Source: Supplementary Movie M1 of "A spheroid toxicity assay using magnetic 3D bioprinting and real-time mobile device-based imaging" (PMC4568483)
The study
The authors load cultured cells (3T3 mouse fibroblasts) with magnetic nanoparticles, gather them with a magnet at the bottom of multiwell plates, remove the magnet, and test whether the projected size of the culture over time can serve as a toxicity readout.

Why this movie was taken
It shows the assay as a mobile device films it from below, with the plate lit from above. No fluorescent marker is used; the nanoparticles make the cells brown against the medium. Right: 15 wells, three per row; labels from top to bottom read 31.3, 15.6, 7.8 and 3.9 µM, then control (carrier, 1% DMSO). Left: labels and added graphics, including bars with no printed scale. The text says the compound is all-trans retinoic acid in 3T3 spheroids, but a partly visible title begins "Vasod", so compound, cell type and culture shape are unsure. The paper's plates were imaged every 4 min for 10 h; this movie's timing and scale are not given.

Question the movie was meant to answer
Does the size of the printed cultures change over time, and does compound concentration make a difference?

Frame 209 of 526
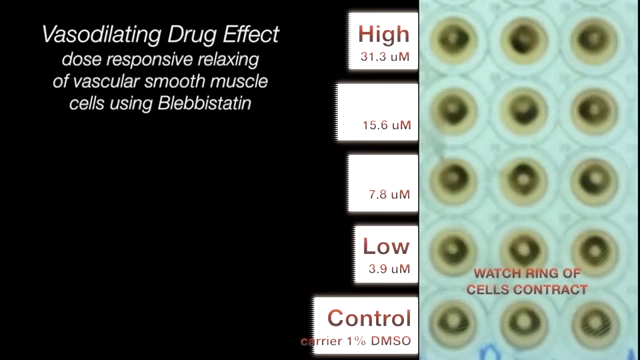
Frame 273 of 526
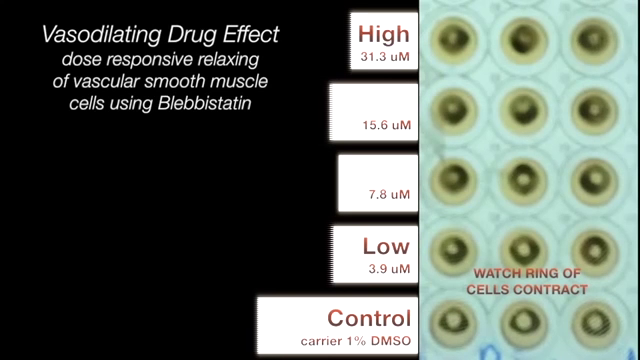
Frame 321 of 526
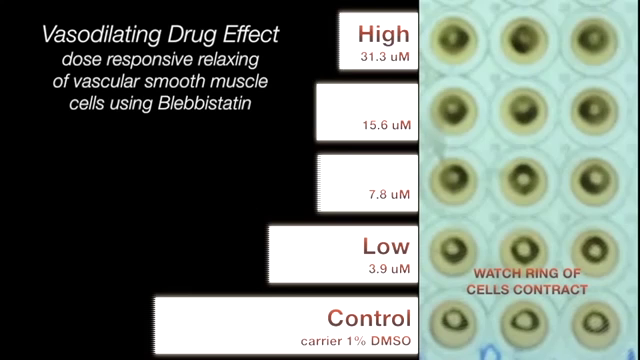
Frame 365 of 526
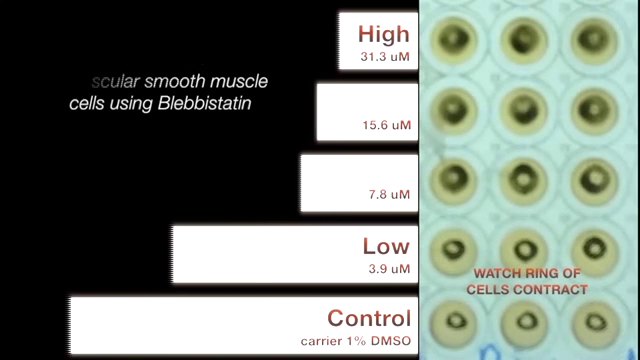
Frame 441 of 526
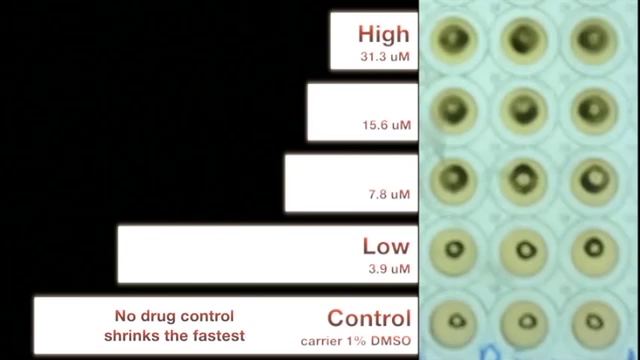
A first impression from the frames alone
The lumen opens before it closes. Seen: in control, the dark band thins from both sides and the lumen widens up to about frame 300, while the outer edge already moves inward. The lumen then narrows. The 3.9 µM rings repeat the sequence later, and 7.8 µM rings show mainly the opening. Simple circumferential tension would narrow the lumen from the start. Inference: cells may first compact locally and pull loosely attached cells out of the centre into the wall, before the connected ring closes as a whole. The turning point may mark when the ring becomes mechanically continuous or releases from the floor. Optical clearing of a thin cell film over the lumen is an alternative.

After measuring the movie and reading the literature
Printed cell rings open slightly before closing
In six of six printed cell rings that closed during the film, the central hole first became slightly larger while the outside edge was already pulling in, and only then shrank; rings at higher doses of a drug labelled as a myosin blocker did not close in the film.

The movie shows rings of magnetised cells, not the spheroids the paper describes; its caption names vascular smooth muscle and blebbistatin. What cannot be tested here comes first: no single cells, ring height, floor contact or myosin activity can be seen, and the film's time base is unknown. The result is a sequence of shapes; the cause is inferred.

I tracked inner and outer edges in 15 wells. All six rings that closed, three control and three at 3.9 µM, first opened. Control lumens peaked at frames 282-290 and 3.9 µM lumens at 312-332. The control outer edge had already moved inward by frames 204-222, so the wall narrowed from both sides, while its midline barely changed until about the turning point. Two of three 7.8 µM rings opened without closing; the third hardly changed.

The size needs care. Control lumen area rose 37-50% over the film, but slow lightening also makes still wells appear to open. Absolute density contours followed from frame 104 do not separate control from high dose, which went against my first argument. I therefore repeated the test over frames 200-288 from a fixed origin with a normalised edge. Control shifted outward 0.53-0.88 px, and 3.9 µM 0.68-0.87 px by frame 320, against -0.13 to 0.27 px in the six highest-dose wells. All four quadrants moved outward in all six closing rings. Simulated blur of a narrowing band gives the wrong sign.

I favour width-wise compaction of a loose annulus followed by whole-ring shortening, at about 65%. The main rival is clearing of a loose inner skirt. It fits control well 0, where the densest contour stayed still, and probably contributes elsewhere. It fits less well in control wells 1 and 2, where contours at every density moved and the lumen was already nearly clear. Peak density did not rise in control as the band narrowed, so compaction without loss of visible material is not demonstrated. The timing match between lumen peak and midline fall is partly arithmetic.

The source paper's text and three figures show no ring or lumen; its supplement was unavailable. The nearest paper opened, the same group's blebbistatin ring assay, reports total ring area and immediate contraction, without inner-edge kinetics in readable text. Gaps that widen and then close are known in cut fibroblast tissue, for another reason. What remains new is modest: a brief lumen opening in uncut printed rings, hidden by a single area readout. Sparse labelled cells and side-view height would decide the cause.

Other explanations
1. Clearing or sinking of a loose inner skirt without motion of the dense wall. For: control w0 densest contour fixed (-0.05 px) while fainter ones move 0.5 px; lumen OD falls in 3.9 µM w0 and w2 and in drugged wells. Against: in control w1 and w2 every contour from OD 0.25 to 0.65 moves outward (0.25-0.65 px, frames 200-288), with lumen OD already 0.00 and 0.06. About 27% as main cause; a likely contributor, and not cleanly separable at this resolution.

2. Blur of a narrowing dark band. Simulated: a fixed inner edge with a retracting outer edge stays put or reads inward, the wrong sign. About 3%.

3. Lighting or medium-colour drift. Real: it moves fixed thresholds 1-2 px in still wells and makes long-window contours uninformative. The drift-matched normalised test still separates 6 closing from 6 high-dose wells. About 3% as the whole cause.

4. Sideways ring drift. Against: all four quadrants move outward from a fixed origin in 6 of 6. Under 2%.

5. Passive spreading after magnet removal, or cross-fades and time remapping in the edited film. Outer edge moves in, not out; a blend should not give a lumen wider than both sources (inference; raw photographs unavailable). Under 3%.

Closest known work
NEAREST, opened: PMC4967891 (text and legends; figures and supplement not viewable): same group's vascular smooth muscle rings with blebbistatin, very likely the assay filmed here. Same: printed rings, phone imaging, dose-dependent slowing. Differs: one projected ring area, contraction said to be immediate, no inner-edge kinetics in the text. Its Figure 1b or SF1 images could show the opening without comment.

Opened: PMC4799373 (passages): cut gaps in fibroblast-collagen tissue widen and then close by contractility. Same: opens, then closes. Differs: opening follows loss of tension after a cut in anchored tissue.

Opened: PMC5412269 (passages): myometrial rings, total area only. Opened: PMC12611874 (passages): inner ring area before and 2 h after agonists, no time course.

Not opened: PMC4309897 (search listing only). PMC3801146, the 2013 printed-ring paper: tried, unavailable, so earlier mention there is possible.

LEFT AS NEW: separate inner- and outer-edge timing showing a brief lumen opening in uncut printed rings.

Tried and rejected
Fixed intensity threshold as sole measure: rejected, drifts in still wells.
Absolute OD contours from frame 104: came out against me as a dose test, similar shifts in high-dose wells; replaced by the drift-matched normalised test.
Blur of a narrowing band: wrong sign in simulation, radii rounded to 0.25 px.
Sideways drift: rejected by quadrants in 6 of 6 rings.
OD mass balance: failed to show conservation in control.
Skirt-clearing simulation: it does move contours at every level, but less where the OD level is high, so level dependence alone cannot fully exclude it.
Release from the floor as the turning trigger: not supported, ring translation comes later in control.

